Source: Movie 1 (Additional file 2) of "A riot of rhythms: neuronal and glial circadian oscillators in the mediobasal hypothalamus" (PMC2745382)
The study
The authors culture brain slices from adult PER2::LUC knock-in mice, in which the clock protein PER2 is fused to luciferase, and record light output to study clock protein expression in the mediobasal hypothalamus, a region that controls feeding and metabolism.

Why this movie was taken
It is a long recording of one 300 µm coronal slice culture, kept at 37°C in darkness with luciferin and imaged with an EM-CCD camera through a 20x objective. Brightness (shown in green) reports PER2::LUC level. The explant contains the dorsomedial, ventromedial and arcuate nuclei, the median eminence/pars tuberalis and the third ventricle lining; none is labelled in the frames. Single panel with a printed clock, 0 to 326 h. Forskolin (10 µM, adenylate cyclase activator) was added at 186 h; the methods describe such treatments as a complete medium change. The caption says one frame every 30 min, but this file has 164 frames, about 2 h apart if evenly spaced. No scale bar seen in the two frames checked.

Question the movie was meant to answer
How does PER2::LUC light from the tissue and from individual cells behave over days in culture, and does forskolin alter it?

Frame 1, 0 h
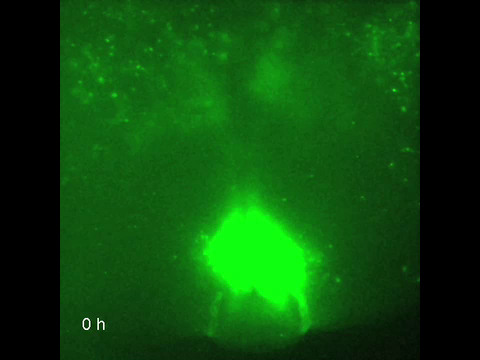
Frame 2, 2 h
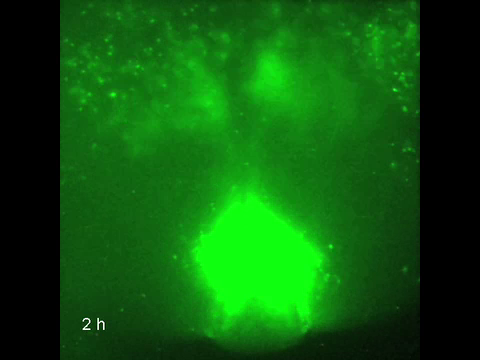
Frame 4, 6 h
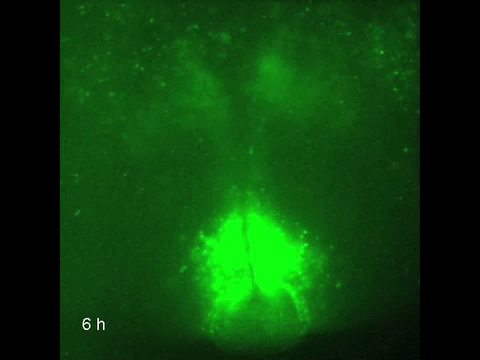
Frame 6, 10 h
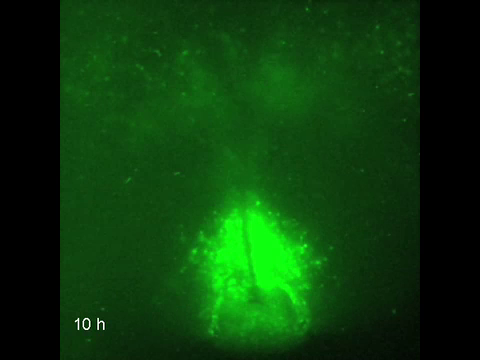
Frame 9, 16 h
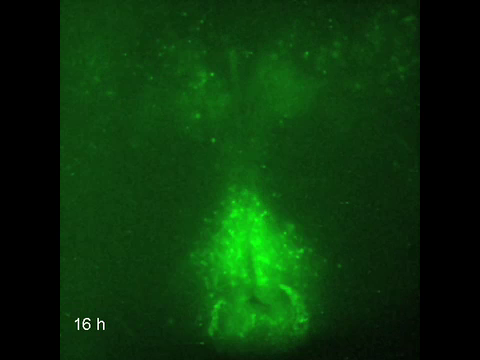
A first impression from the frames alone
The response to forskolin plus fresh medium closely repeats the response to setting up the culture. Seen: at the start the lobes crest at about 2 h, bottom near 16 h and peak again near 24 h. After 186 h they crest at about 188 h (2 h after treatment), bottom near 200 h (14 h) and peak near 212 h (26 h). Extending the last weak pre-treatment crests (134 and 156 h) at 22 h puts the next troughs near 189 h and peaks near 200 h, so the treatment arrived close to a predicted trough yet was followed by a crest. Inference: both events set the clock to a similar phase, as a strong (type 0) reset would. The event they share is fresh medium and handling, not forskolin, which makes medium change a serious candidate for the reset. It does not exclude a forskolin effect on amplitude. Caveats: the delay between slicing and clock 0 is unknown, early frames saturate, and the pre-treatment phase comes from weak crests.

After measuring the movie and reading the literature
Restart with forskolin resembles start of culture
In two filmed brain slices, clock-protein light crests, dips and peaks again on a similar timetable after forskolin in fresh medium as at the start of culture; these movies cannot separate drug from medium, but the paper's one drug-free trace shows fresh medium reviving the rhythm far less.

What cannot be settled comes first. There is no vehicle movie, no forskolin without a medium change, and both slices were treated at similar phases. These movies therefore cannot assign the cause or prove a type 0 reset, and I have no single-cell test that worked.

The timing itself is real. Arcuate light in Movie 1 crests at 2-4 h, bottoms at 16 h and peaks at 24 h; after 186 h it does so at +2, +14 and +26 h. Movie 2 gives 4, 16, 24 h and +4, +16, +26 h. Start and restart peaks agree within 4 h in 7 of 8 regions in each movie, but within one frame in only 5 and 4 of 8. The median eminence of Movie 1 (34 vs +26 h) and the ventricle lining of Movie 2 (20 vs +26 h) do not fit. The first crest is largely an instant light step also seen in dim tissue, and clock 0 follows cull by an unknown delay.

Was the rhythm displaced? Extrapolated old phase missed the new peak by more than 6 h in 6 of 8 and 5 of 8 regions, against 1 of 32 tests across untreated gaps. Five of 16 regions were not displaced that far, regions overlap and share scattered light, and several Movie 2 values depend on detrending. Old phase maps predict later maps across an early untreated gap (r about 0.7), weakly across a later one, and not across treatment (0.01).

Is fresh medium responsible? The paper argues against it as the main source of revival. One drug-free serum change after forskolin gave a far weaker response, captioned as no revival. Two TTX medium changes raised light but did not boost arcuate or DMH rhythms; they fell near an expected crest, so phase is untested. The nearest later study found no amplitude gain in control arcuate or DMH cultures and clear gains with forskolin. Forskolin at this dose gives type 0 curves in Rat-1 cells. On the other side, small bumps follow the drug-free change at about +25, +50 and +75 h, KCl written as 10 uM restarts rhythms, and atrial tissue shifts by about 4 h on any medium treatment.

The paper already reports that culture resets these nuclei and that forskolin resynchronises them. The likeliest account is two strong perturbations ending at a similar phase. What is left as new is a remark: the lags are alike in two slices. Vehicle changes at several phases would decide whether medium sets phase.

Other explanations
1. Medium change/handling sets phase, forskolin only adds amplitude (about 0.2). For: Fig. S1 shows small bumps I read by eye at about +4, +25, +50, +75 h after the drug-free change (n=1); atrial explants shift about 4 h on any medium treatment, even their own medium. Against: those bumps are roughly a fifth of the forskolin peaks; forskolin's S1 peak is near +30 h, not +25 h. Fig. 6A has two further forskolin-free medium changes (TTX on about 48 h, off about 120 h): light steps up, but Arc and DMH peaks then fall near where the existing rhythm would put them and are not boosted, though the ependymal rhythm grows (by eye, one slice). Both changes fell near an expected crest, where a reset to crest would be invisible, so this denies strong revival but does not test phase.
2. Luciferin replenishment alone (about 0.05): explains much of the instant step, not several 22 h cycles with displaced phase.
3. Undisturbed rhythm, coincidental match (about 0.05): disfavoured by 11 of 16 vs 1 of 32 displacement counts, though 2 of 8 Movie 1 regions fit it.
4. A fixed shift rather than a reset (remaining about 0.05, but poorly constrained): not excluded, since old phases were similar between slices; disfavoured by left and right arcuate of Movie 1 (predicted +13.5 and +22.5 h) both peaking at +26 h.

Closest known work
Nearest: PMC3084722 (opened), same group and tissues, control vs forskolin by complete medium change: control does not raise amplitude, forskolin does. WT DMH reset by culture, WT Arc/ME/PT not reset in darkness-housed mice, unlike the 2009 Arc result. No phase after medium change in the passages read.
PMC2745382 (source, opened): cull reset and forskolin resynchronisation; lags plotted, not compared.
PMC5513448 (opened): 10 uM forskolin, type 0 in Rat-1 cells, described as added to the medium.
PMC3479129 (opened): medium treatment shifts atrial and liver phase; SCN hardly; authors argue shift, not simple reset.
PMC6170461 (passages opened): medium exchange shifts SCN slices by phase.
Left as new: only the remark that the two lags are similar, in 2 slices.

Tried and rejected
Movie 2 as a test of old-phase independence: similar treated phase, rejected. Local-contrast blocks as cells: near-random group phase; continuity r 0.32, 0.49, 0.49 in three untreated gaps and 0.15 in the fourth, -0.13 and 0.04 across treatment, not used as cell evidence. Movie 2 coherence rise to 0.98: dropped as evidence, because R is 0.66-0.98 depending on detrending. Movie 1 coherence rise (0.59 to 0.98) kept only as tissue level, scattered light included. Start-to-post fine spatial match: r 0.03 and 0.47, inconsistent. Fig. 6A as a reset test: change timed near expected crest. All figure timings were read by eye.

